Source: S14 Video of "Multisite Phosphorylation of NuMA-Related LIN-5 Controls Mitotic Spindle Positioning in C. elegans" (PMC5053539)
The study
The authors change single phosphorylated residues of LIN-5, a NuMA-related protein of the cell division machinery, by genome editing in C. elegans, and test what this does to the spindle, chromosome segregation and the motor protein dynein in early embryos.

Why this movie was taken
It is the LIN-5-depleted condition in a set of live recordings of meiosis that also includes embryos with wild-type LIN-5 and two LIN-5 mutants. The strain is mcherry::dhc-1; gfp::tubulin; egfp::lin-5. Young adults were injected with egfp dsRNA to remove eGFP-tagged LIN-5 and kept 24 h at 15 °C; the dissected embryo was imaged by wide-field microscopy at 20 °C. Only the mCherry::DHC-1 channel (dynein heavy chain, tagged at its own gene) is shown, in grey, unprocessed; tubulin is in a separate movie. Single panel, anterior to the left. Frames are 10 s apart, 33 frames; no clock or scale bar is visible in the frames supplied.

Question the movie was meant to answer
Where is dynein during meiosis in an embryo lacking LIN-5, and how do its distribution and level change over time?

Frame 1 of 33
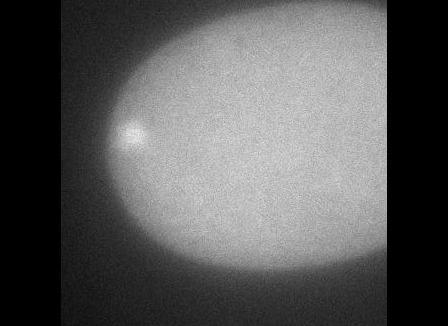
This is the anterior part of a newly fertilised C. elegans embryo, whose oocyte chromosomes still have to complete two very unequal meiotic divisions. They do so on a small spindle without centrosomes, held close to the anterior cortex so that discarded chromosomes leave in polar bodies. Dynein, a minus-end-directed microtubule motor, is carried in a large cytoplasmic pool and also binds spindle structures. In earlier work on wild-type meiosis, LIN-5 and its partner ASPM-1 concentrated dynein at the spindle poles around anaphase onset, and dynein then turned the shortening spindle perpendicular to the cortex. Removing LIN-5 tests how much dynein localisation depends on it, and whether any binding persists by other routes, such as kinetochores.

At the start, mCherry::DHC-1 fills the cytoplasm fairly evenly and is enriched in one compact patch just inside the anterior cortex, where the meiotic spindle should lie. Some dynein therefore gathers in the spindle region despite the egfp RNAi, although residual LIN-5 cannot be excluded. The patch is blurred, with no distinct pair of poles, so whether dynein sits on chromosomes, microtubules or poles is unresolved. Without tubulin or a chromosome marker, the meiotic stage and spindle orientation also remain uncertain; a spindle before anaphase is probable.

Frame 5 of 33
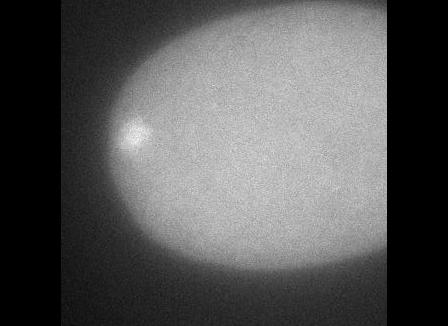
Dynein accumulates on the meiotic spindle over these 40 s, probably because the spindle itself is still growing and offers more binding sites. The mCherry::DHC-1 mass just inside the anterior cortex broadens, and its total excess over the nearby cytoplasm rises by about 30%. The matching tubulin recording of this embryo shows the spindle sharp from the start and gaining roughly half as much tubulin again, so recruitment from the cytoplasmic pool is more likely than drift into focus. Motors could be binding new spindle microtubules or kinetochores.

The enrichment remains a single diffuse mass without two poles. That cannot yet be put down to loss of LIN-5: in the wild-type recording, dynein also fills the spindle evenly while the spindle is long, and caps its poles only later. In other work too, pole enrichment is slight before anaphase and strong only as anaphase begins (PMC8963883).

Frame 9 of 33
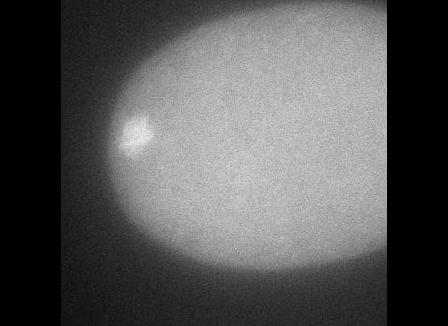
Dynein keeps accumulating on the spindle, so at least part of its recruitment continues despite LIN-5 depletion. Over these 40 s the mCherry::DHC-1 mass gains roughly another fifth in total, mainly by widening; it becomes little brighter at its core, and the surrounding cytoplasm stays about the same. Tubulin in the same embryo rises in step, by about a third, so the motor is probably filling a spindle that is still enlarging, at a nearly constant density.

The motor fills a broad, somewhat angular mass rather than two polar caps, and its longer axis runs obliquely along the nearby cortex. Such a distribution would suit dynein spread over spindle microtubules or kinetochores. The spindle neither shortens nor turns perpendicular to the cortex. It has therefore probably not reached the late stage when wild-type dynein gathers at poles, and since wild-type dynein is also diffuse in a spindle of full length, the absence of caps cannot be attributed to LIN-5 loss.

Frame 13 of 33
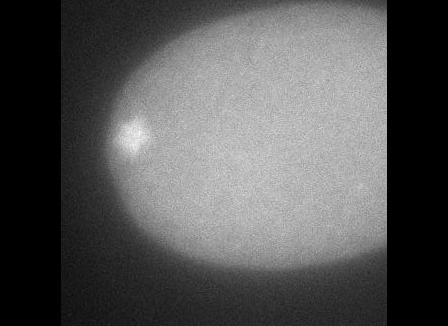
The spindle becomes rounder in outline and settles very slightly nearer the anterior cortex, while the amount of dynein on it hardly changes. The mCherry::DHC-1 mass loses much of its elongation within the first 20–30 s and covers about 12% less area, with slightly higher density. Tubulin in the same embryo rounds in the same frames but does not decline; it still rises a little. A spindle tilting in depth or rearranging its microtubule bundles therefore seems likelier than the shortening that leads into anaphase. Dark gaps between its bundles, probably the chromosomes, lie spread across the tubulin mass, as they would if the spindle is seen partly along its axis.

Beside the spindle, the anterior outline shows a shallow flattening on one side. It is very small, and a comparably slight ripple was present earlier, so it does not time the division. Dynein still fills one mass without polar foci. With the spindle apparently still before anaphase, that says nothing yet about LIN-5, and poles stacked in depth would be hard to tell apart.

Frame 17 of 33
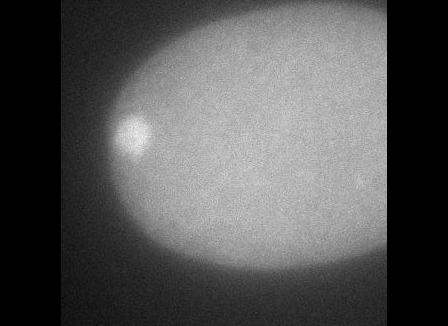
Dynein accumulation resumes as the spindle enlarges again. The mCherry::DHC-1 mass changes from angular to a smooth-edged oval, spreading over about a third more area, while its density stays nearly the same, so the total bound motor rises by about a fifth. Tubulin in this embryo increases by a similar proportion and the spindle lengthens slightly, which fits more motor binding to more microtubules. The rounding just before was therefore not the start of a lasting shortening.

The oval keeps its longer axis roughly along the cortex, with no turn toward the perpendicular. The anterior outline becomes only slightly blunter, and the spindle does not clearly approach it. Dynein fills the spindle without polar caps, just as it does in the wild-type recording before its spindle shortens, so the diffuse pattern still does not reveal a LIN-5 defect. It does show that this pre-anaphase pool forms without needing much LIN-5. No separating masses reveal chromosome segregation.

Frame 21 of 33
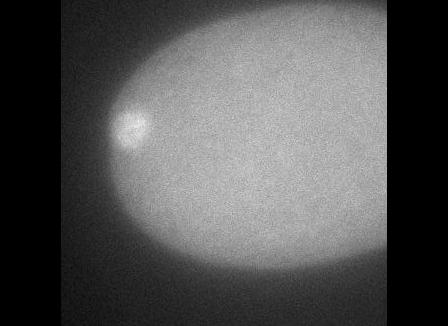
Spindle-bound dynein reaches its maximum and then begins to fall as the spindle starts to shorten. Total mCherry::DHC-1 excess holds for about 30 s, although its density slips slightly earlier, and drops by some 8% in the last 10 s, while the surrounding cytoplasm changes little. Tubulin in this embryo peaks and the spindle loses about an eighth of its length, the first sustained shortening, so anaphase is probably beginning. The dynein mass does not shrink with it and now extends past the dense tubulin, as motor loosening from the spindle edge might.

The remaining motor is somewhat uneven, with slightly more on the side facing the embryo interior, but forms no cap. The spindle slides a short way along the cortex, and the outline beside it bulges slightly, perhaps because actomyosin contraction displaces both. In the wild-type recording, dynein stays evenly spread during early shortening and caps the poles soon after, so this is about when such caps would be expected. Neither rotation nor chromosome separation can be read.

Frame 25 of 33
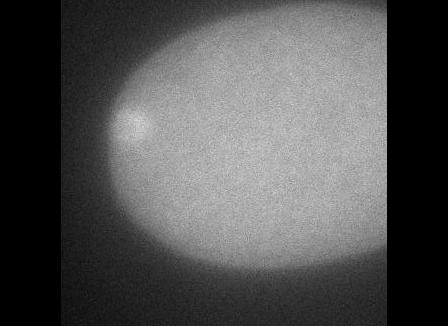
Dynein continues to leave the spindle, and it does so just when it should gather at the poles. The mCherry::DHC-1 mass changes little over the first 10 s, then fades step by step, losing about a quarter of its total while its extent hardly changes. Tubulin in the same embryo shows the spindle shortening until it looks round and losing about a fifth of its signal, so anaphase is now likely. Focus drift is a weak alternative, because the nearby outline and the tubulin structure stay sharp. The cytoplasm is nearly constant, as expected if a small bound pool disperses into a much larger soluble one.

In the wild-type recording, a spindle at this degree of shortening has bright dynein caps at both ends. Here dynein weakens throughout, with only a faint bias toward the interior, which supports failed LIN-5-dependent polar recruitment; a tilted spindle could hide part of a cap. Because motor and tubulin decline together, loss of spindle microtubules is a simple cause. Release from kinetochores as CDK1 activity falls is also possible.

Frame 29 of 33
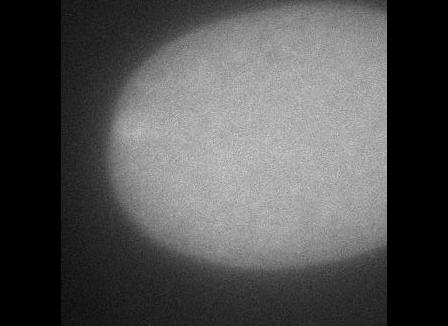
Dynein on the spindle halves over this interval, so most of the pool that accumulated despite LIN-5 depletion has now dispersed. The mCherry::DHC-1 mass fades at each 10-s step, and roughly a third of its peak excess remains, while the cytoplasm stays nearly constant. Tubulin in this embryo also falls by about half and narrows to a short bar, so dynein is leaving a spindle that is losing microtubules. The faint remnant appears stronger toward the interior partly because the cytoplasm thins at the cortex; allowing for that, it is centred on the spindle.

In wild-type meiosis, the drop in CDK1 activity around anaphase permits spindle shortening and dynein-dependent rotation, and LIN-5 holds dynein at the poles. Here the early pool declines with no polar pool replacing it. The fading alone is not the defect, because wild-type dynein also declines in late anaphase (PMC8963883); the missing step is the polar accumulation before that decline. The route that held the early pool remains unresolved between microtubules and kinetochores.

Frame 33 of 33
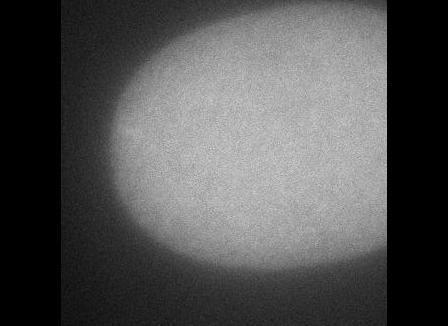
Dynein dwindles to a trace on the spindle, and no polar pool takes its place before the recording ends. The excess falls from about a third to about one seventh of its peak, while cytoplasmic mCherry::DHC-1 stays nearly constant. What remains is a thin band through the middle of the spindle, lying on the short bar of tubulin that persists in this embryo, rather than a focus at either end. About halfway through, the band shows briefly as a clearer, curved streak. Tubulin is also crisper in that frame, so better focus explains it more simply than new binding.

Over the whole movie, dynein builds up with the spindle, peaks as shortening begins, and then disperses over roughly two minutes. The early pool needs little LIN-5. A kinetochore share is plausible, since in other work kinetochore dynein was still present in oocytes treated with lin-5 RNAi (PMC8963883), but its decline in step with tubulin also suits microtubule binding. The missing polar phase fits a requirement for LIN-5. Chromosome separation, spindle rotation and a polar body cannot be read from dynein alone, so the outcome of the division remains open.

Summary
In the *C. elegans* oocyte, a small centrosome-free spindle at the anterior cortex discards chromosomes into polar bodies. In wild type, LIN-5 and ASPM-1 concentrate dynein at its poles around anaphase onset, and dynein turns the shortened spindle perpendicular to the cortex. In this LIN-5-depleted embryo, dynein is on the spindle from the start and roughly doubles in total by 180–190 s, mainly because the mass enlarges, with one pause around 100–120 s when the spindle briefly rounds. The matching tubulin recording shows the spindle growing over the same period, so motor and microtubules increase together. The spindle then shortens from about 180 s, as expected near anaphase. Instead of capping the poles, dynein fades: about two thirds of its peak remains at 240 s, one third at 280 s and one seventh at 320 s. The cytoplasmic pool declines by less than a tenth. Tubulin falls nearly in parallel, so loss of spindle microtubules could account for much of the release, with release from kinetochores as CDK1 activity falls another possibility.

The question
The movie answers it largely, with help from its controls. Dynein lies throughout the cytoplasm and, for a time, across the whole spindle. Its spindle level rises from frame 1 to about frame 20, then falls to a trace by frame 33, ending as a thin band on the remaining tubulin. The diffuse early pattern is not the defect, because the wild-type recording looks the same before shortening, and the early pool here is at least as strong relative to the cytoplasm. Nor is the final loss, because wild-type dynein also declines late. The difference lies between: as the wild-type spindle shortens, dynein moves into bright caps at both ends and the spindle turns, whereas no caps appear here. Strong polar accumulation therefore seems to need LIN-5, while earlier spindle recruitment needs little. One embryo per condition, possible residual LIN-5, blur, and a spindle that may be viewed partly along its axis limit the conclusion.

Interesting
First, dynein fills the spindle without LIN-5 and rises and falls nearly in step with tubulin. It could be held by microtubules, or by kinetochores, where oocyte dynein depends on the RZZ subunit ZWL-1 and on NUD-2 (PMC10329006) and where it is still present in *lin-5(RNAi)* oocytes (PMC8963883). I am confident that the binding is real and unsure of its site. Depleting ZWL-1 together with LIN-5, with a chromosome marker, would test this.

Second, the anterior outline beside the spindle bulges slightly and becomes blunter from about 180 to 240 s, while the spindle slides along the cortex, and then relaxes. Control oocytes form shallow cortical ingressions during anaphase (PMC10569601), so contraction may proceed without LIN-5. Confidence is low to moderate, because the change is small. Imaging non-muscle myosin NMY-2 with tubulin would test it.

Third, the last dynein forms a band across the middle of the spindle, on the tubulin bar, from about 280 s. It could mark motor on midzone microtubules, or simply the densest microtubules that remain. Confidence is moderate for its position and low for its meaning. Confocal stacks of dynein, tubulin and chromosomes in several embryos would distinguish these and show whether the spindle ever turned.

